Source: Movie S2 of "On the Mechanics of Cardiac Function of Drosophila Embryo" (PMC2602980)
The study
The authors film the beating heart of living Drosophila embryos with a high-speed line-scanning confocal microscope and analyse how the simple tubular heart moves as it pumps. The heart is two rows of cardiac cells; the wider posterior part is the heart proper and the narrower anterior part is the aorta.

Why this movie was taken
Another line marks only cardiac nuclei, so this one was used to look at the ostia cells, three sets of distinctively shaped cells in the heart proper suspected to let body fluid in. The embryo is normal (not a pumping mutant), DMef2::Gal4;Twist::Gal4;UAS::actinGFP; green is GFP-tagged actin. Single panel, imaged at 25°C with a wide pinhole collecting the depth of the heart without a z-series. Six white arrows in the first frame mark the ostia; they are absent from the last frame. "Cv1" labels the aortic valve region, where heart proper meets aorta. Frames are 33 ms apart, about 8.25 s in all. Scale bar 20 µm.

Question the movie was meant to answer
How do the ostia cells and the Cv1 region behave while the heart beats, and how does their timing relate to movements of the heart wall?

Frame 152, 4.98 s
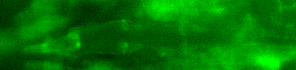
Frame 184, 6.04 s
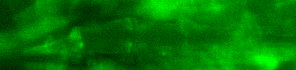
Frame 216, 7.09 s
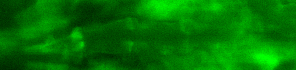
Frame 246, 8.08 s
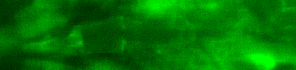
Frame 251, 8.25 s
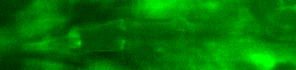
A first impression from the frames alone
Ostia cells and the outlet change about one frame before the wall stroke. Seen: at 4.98 s the ostia cells are already compact while the wall is barely drawn in. Between 8.08 and 8.12 s the posterior cells switch from spread to cap-and-tip within one frame, whereas most wall narrowing falls between 8.12 and 8.18 s. The lumen entering Cv1 darkens in the same early frames. Recovery also comes first at 4.42 s. Inference: ostia cells may be activated earlier, may shorten faster because they carry less load, or may be compliant flaps moved by the first rise in pressure. Early inlet closure would limit backflow. The lead is close to the frame time and compares a fast shape switch with a gradual stroke, so it does not prove earlier activation.

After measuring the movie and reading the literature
Valve ends snap while the heart wall squeezes
In the beating fly embryo heart, the rear inlet cells and the outlet reach their half-way point about one frame before the wall, mostly because they snap quickly while the wall squeezes gradually; whether they also start a few milliseconds earlier cannot be settled at this frame rate.

The onset question is not settled, so that comes first. The reader saw ostia cells switch about a frame before the wall. In 21 usable beats the top and bottom walls step inward in the same frame as the rear ostium in 20, but the step exceeds noise in only 15 and 10. At 33 ms a lead of under half a frame cannot be excluded. One quoted example is also wrong: at 4.98 s the walls are already 59-77% in.

What is seen. At the half-way point the rear ostium edge and the Cv1 lumen precede the top wall by 37-38 ms in 22 of 22 beats. Against the bottom wall the ostium lead is 9 ms, and 2 ms near the start. The ostium takes about 52 ms from 15 to 85%, the walls about 80. Simulated signals with one common start and these speeds give a half-way lead of 25-33 ms; a full-frame lead would give 57-65. So most of the lag is speed, and a whole frame of early onset is unlikely. The top-wall values sit nearer to an 8-16 ms lead than to none.

Recovery is a clearer shift, because fall times are alike. The ostium half-recovers before the top wall in 21/21 beats, the bottom wall in 20/21 and the upper anterior wall in 18/21; the Cv1 lumen in 21/21, 21/21 and 18/21. Against it, the gap beneath the ostium begins recovery together with the bottom wall (10/15).

Scope. This covers the rear ostia pair and the Cv1 lumen of one embryo. The middle ostia showed no clear lead and the anterior pair could not be tracked.

Other movies. In S1 (5 beats) and S3 (mutant, 4 beats) rear-tip and outlet nuclei jump quickly while the wall closes slowly. The S1 tip appears a frame or two before one wall site in 5/5 beats but in the same frame as two others in 4/5 and 3/5; the outermost S3 tip column has no lead. Tip and outlet also relax before the wall there. S4 was only viewed.

Cause is untested. Compliant ends moved by pressure, low load and slightly earlier activation all remain; no calcium or force was recorded. The paper calls the ends passive, and its Fig 3C and Fig 4 plot related nuclear behaviour. Larval work attributes valve opening to pressure.

Verdict: mainly an ordinary difference in speed, with earlier recovery the part worth a faster recording.

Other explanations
1) A small true lead of about 8-16 ms, electrical or from low load: about 30%; favoured by the top wall and one S1 wall site, not by the bottom wall. 2) Ostia activated a full frame early: about 5%; disfavoured by the simulation and by walls moving in the switch frame in 20/21 beats. 3) Row-by-row scan skew or tilted focus explains all of the lag: about 5%; may explain why the bottom wall leads the top by about 14 ms, but not the shorter rise or the repeat in S1 and S3. Scan direction is not stated in the paper. 4) A travelling wave: unlikely; in S1 rear tip and outlet appear within one frame of each other in 5/5 beats. 5) Focus changes rather than motion: possible for the Cv1 darkening and gap box, which are intensity measures; less so for the tracked ostium edge.

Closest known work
Nearest: PMC2602980 (opened, full): the source; same closing during contraction, passive ends, and plotted fast outlet; lacks sub-beat ostia timing and recovery order. PMC11925464 (opened, passages): larval heart, intracardiac valve opens in systole from increased forward pressure; no ostia-to-wall lag in passages read. PMC13156796 (opened, passages): valve cells deform in systole; no ostia timing there. PMC2672055 (opened, passages): grasshopper, could not tell active from passive ostial opening. PMC5044875 (opened, passages): ostia identity, no timing. PMC7603477 (search opening only, not opened): cockroach heart and valve imaging. Left as new: a number for rear-ostium speed and its earlier recovery in this one embryo.

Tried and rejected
Edge tracking of the faded upper anterior wall jumped; its registered track is noisy. Two-parameter onset fits scattered and gave larger leads for Cv1 (-64 ms vs top wall, -54 vs bottom) and the gap box (-58, -33), against my reading; interquartile ranges of 48-77 ms, so not relied on. An earlier frame test on 17 selected beats gave 17/17; replaced by 21 beats with a noise threshold. In S3 the outermost tip column (x=10) showed no lead, unlike x=25. Middle and anterior ostia tracks did not follow beats. The gap box is poor before about frame 105 because of drift. Frame 1 dropped (labels, brightness); no splice or repeat.

